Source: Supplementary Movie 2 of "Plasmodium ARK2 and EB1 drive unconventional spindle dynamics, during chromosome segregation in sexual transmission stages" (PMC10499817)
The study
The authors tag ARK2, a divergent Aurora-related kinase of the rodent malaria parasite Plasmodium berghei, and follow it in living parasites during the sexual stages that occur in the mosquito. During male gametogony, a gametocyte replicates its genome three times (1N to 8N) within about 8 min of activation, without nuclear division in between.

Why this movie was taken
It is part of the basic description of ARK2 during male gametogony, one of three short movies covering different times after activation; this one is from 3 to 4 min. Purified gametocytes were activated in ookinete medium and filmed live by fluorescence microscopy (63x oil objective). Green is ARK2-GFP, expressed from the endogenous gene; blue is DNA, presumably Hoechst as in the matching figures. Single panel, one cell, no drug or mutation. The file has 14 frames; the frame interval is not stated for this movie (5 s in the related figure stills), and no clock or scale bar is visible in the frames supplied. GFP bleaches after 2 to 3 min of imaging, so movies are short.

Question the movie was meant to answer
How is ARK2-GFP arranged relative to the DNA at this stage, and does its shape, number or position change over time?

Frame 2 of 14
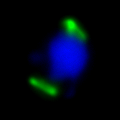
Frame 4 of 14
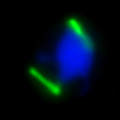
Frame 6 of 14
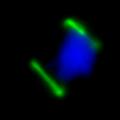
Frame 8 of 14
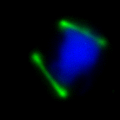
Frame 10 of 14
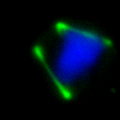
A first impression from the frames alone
Both spindles elongate with no metaphase-like pause, and ARK2 splitting does not change the rate. Seen: the lower rod grows by similar steps in almost every frame, before its midzone dims (frames 2-7) and after (frames 8-12), reaching nearly three times its starting projected length. The upper rod follows a similar course up to frame 10. Neither shows a plateau or a jump when ARK2 leaves the middle. Established: many mitotic cells hold spindle length roughly constant in metaphase and elongate at anaphase onset. Inference: pole separation here may be one continuous process (microtubule growth or sliding), with ARK2 splitting superimposed rather than triggering a new phase. That would suit a mitosis lasting about a minute, with little or no waiting for chromosome alignment.

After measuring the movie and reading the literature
Malaria spindle lengthens without pausing partway, then stops
In dividing male malaria parasites, three of three clearly measurable spindles lengthened from short to nearly full length without pausing partway, and none of six clearly sped up when its middle emptied of the marker protein, but several stopped at full length before the middle had emptied, so a pause there cannot be ruled out.

What cannot be tested comes first: there is no 3D pole distance, no reliable clock and no pole marker, and kinetochore splitting was not timed against length. Mechanism is therefore open.

Male gametogony builds and splits spindles in quick succession. Many mitoses hold spindle length steady before a distinct anaphase elongation. The first reader saw no such hold here and no rate change when ARK2 left the middle.

For the lower spindle this is largely right. Projected length grows from 25.5 to 69.5 px over frames 1-12 on one line (3.96 px/frame, rms 0.43), with no slope change when the midzone dims (+0.19 +/- 0.33). Both ends stay sharp, so untilting alone is implausible. The upper spindle is weaker support: its early frames are blurred, and frames 4-11 give a marginal acceleration at dimming (+0.60 +/- 0.53).

'No plateau' is wrong at full length. Both spindles slow at the end, the upper with a bridge of a third of pole intensity still present. In Movie 4, and in both EB1 spindles of Movie 12, length is flat while the bridge persists; in Movie 4, NDC80 still lies along it. In Movie 2 lower, Movie 1 and Movie 11, most clearing happens during growth.

Counting 7 spindles in 5 cells: no pause partway in 3 of 3 clean cases; no clear acceleration at clearing in 6 of 6 usable cases, though fitted in only two; clearing mostly during growth in 3, after the stop in 3, ambiguous in 1. Against a simple story, Movie 1 is not constant-rate (2.6 then 5.1 px/frame), and pole distance shrinks after the stop in Movies 4, 11 and 12. Bending explains part of the plateau. This movie's labelled stills do not match evenly spaced frames, so constancy per second is unproven; the mean is about 0.095 um/s if labels and bar hold.

I favour one elongation run to near-full span, then a stop, with midzone clearing loosely placed around it. A brief metaphase-like stage at full length remains possible, and the authors draw one (Fig 8C).

The source describes extension, bridge and collapse and says no clear anaphase is observed, without a length curve in what I viewed. A later fixed-cell study raises a duplication-elongation-split programme without metaphase-like biorientation (PMC13439184). The idea is known; what remains is a small set of live length curves showing that clearing has no fixed order relative to the stop.

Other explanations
1. Metaphase-like hold at FULL length before kinetochore separation (about 45% that some such hold exists; compatible with no pause partway). For: Movies 4 and 12 flat with bridge present; NDC80 along the bridge in Movie 4; Fig 8C. Against: clearing mostly during growth in Movie 2 lower, Movie 1, Movie 11. 
2. Plateau is partly geometric: the spindle meets the nuclear far side and bends (about 35% as contributor). For: Movie 4 chord 64.5 to 62.2 px while contour 64.7 to 68.5; Movie 12 upper chord 80.4 to 81.2 while contour 82.7 to 89.5, frames 4-7 (rough tracing; falls to 85.4 at frame 8). Against: contour growth far slower than before. 
3. Untilting explains early lengthening (about 5% alone for lower; about 40% as contributor for upper f1-4). Against for lower: about 69 degrees tilt and over 5 um depth needed, yet both ends stay sharp. Projection can still bias rates. 
4. Constant rate results from uneven timing or frame choice (about 40% that the true rate is not constant). For: still labels, Movie 1 slopes. Against: does not remove monotonic growth. 
5. A modest acceleration at ARK2 clearing is real but hidden (about 20%). For: upper frames 4-11, +0.60 +/- 0.53. Against: lower +0.19 +/- 0.33. 
6. Bleaching or scaling makes the split (under 5%): midzone and pole are compared within a frame.

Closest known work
Nearest: PMC13439184 (opened; 2026, after the source). U-ExM of fixed P. berghei microgametocytes: first spindle elongates as MTOCs move apart, no equatorial plate, kinetochores lateral; raises a 'sequential duplication-elongation-split programme in the absence of metaphase-like biorientation'; spindle length compared at 6 and 12 min in fixed cells; many cells dwell in the single-spindle state at 4 min, which speaks for some waiting. Left as new: within-spindle live length curves against midzone clearing, in 7 spindles. 
PMC7340582 (opened): NDC80 focus extends to a bridge, halves separate; kinetochores pole to pole, unlike a canonical plate; no length kinetics in passages read. 
PMC7591757 (opened): kinesin-5, same sequence. 
PMC10199041 (opened): EB1, three rounds of spindle elongation and splitting, lateral attachment. 
PMC12092005 (opened): SUN1/ALLAN; no spindle velocity found in passages read. 
PMC9418836 could not be opened.

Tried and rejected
Untilting alone for the lower spindle: rejected on geometry and sharp ends. Rate change at dimming: none in lower, marginal rise in upper frames 4-11, so not excluded in general. Constant rate as a general rule: dropped (Movie 1; uneven still labels). Absolute intensity: dropped, frames separately scaled. Seed lengths: noisier (rms about 1 px), same lower trend, though over frames 1-12 a free second slope is higher (3.41 then 4.75, knot 9.5) without winning on AICc (9.7 v 8.5). DNA size: threshold-dependent, not used. Contour tracing: rough. NDC80 timing against length: not quantified.

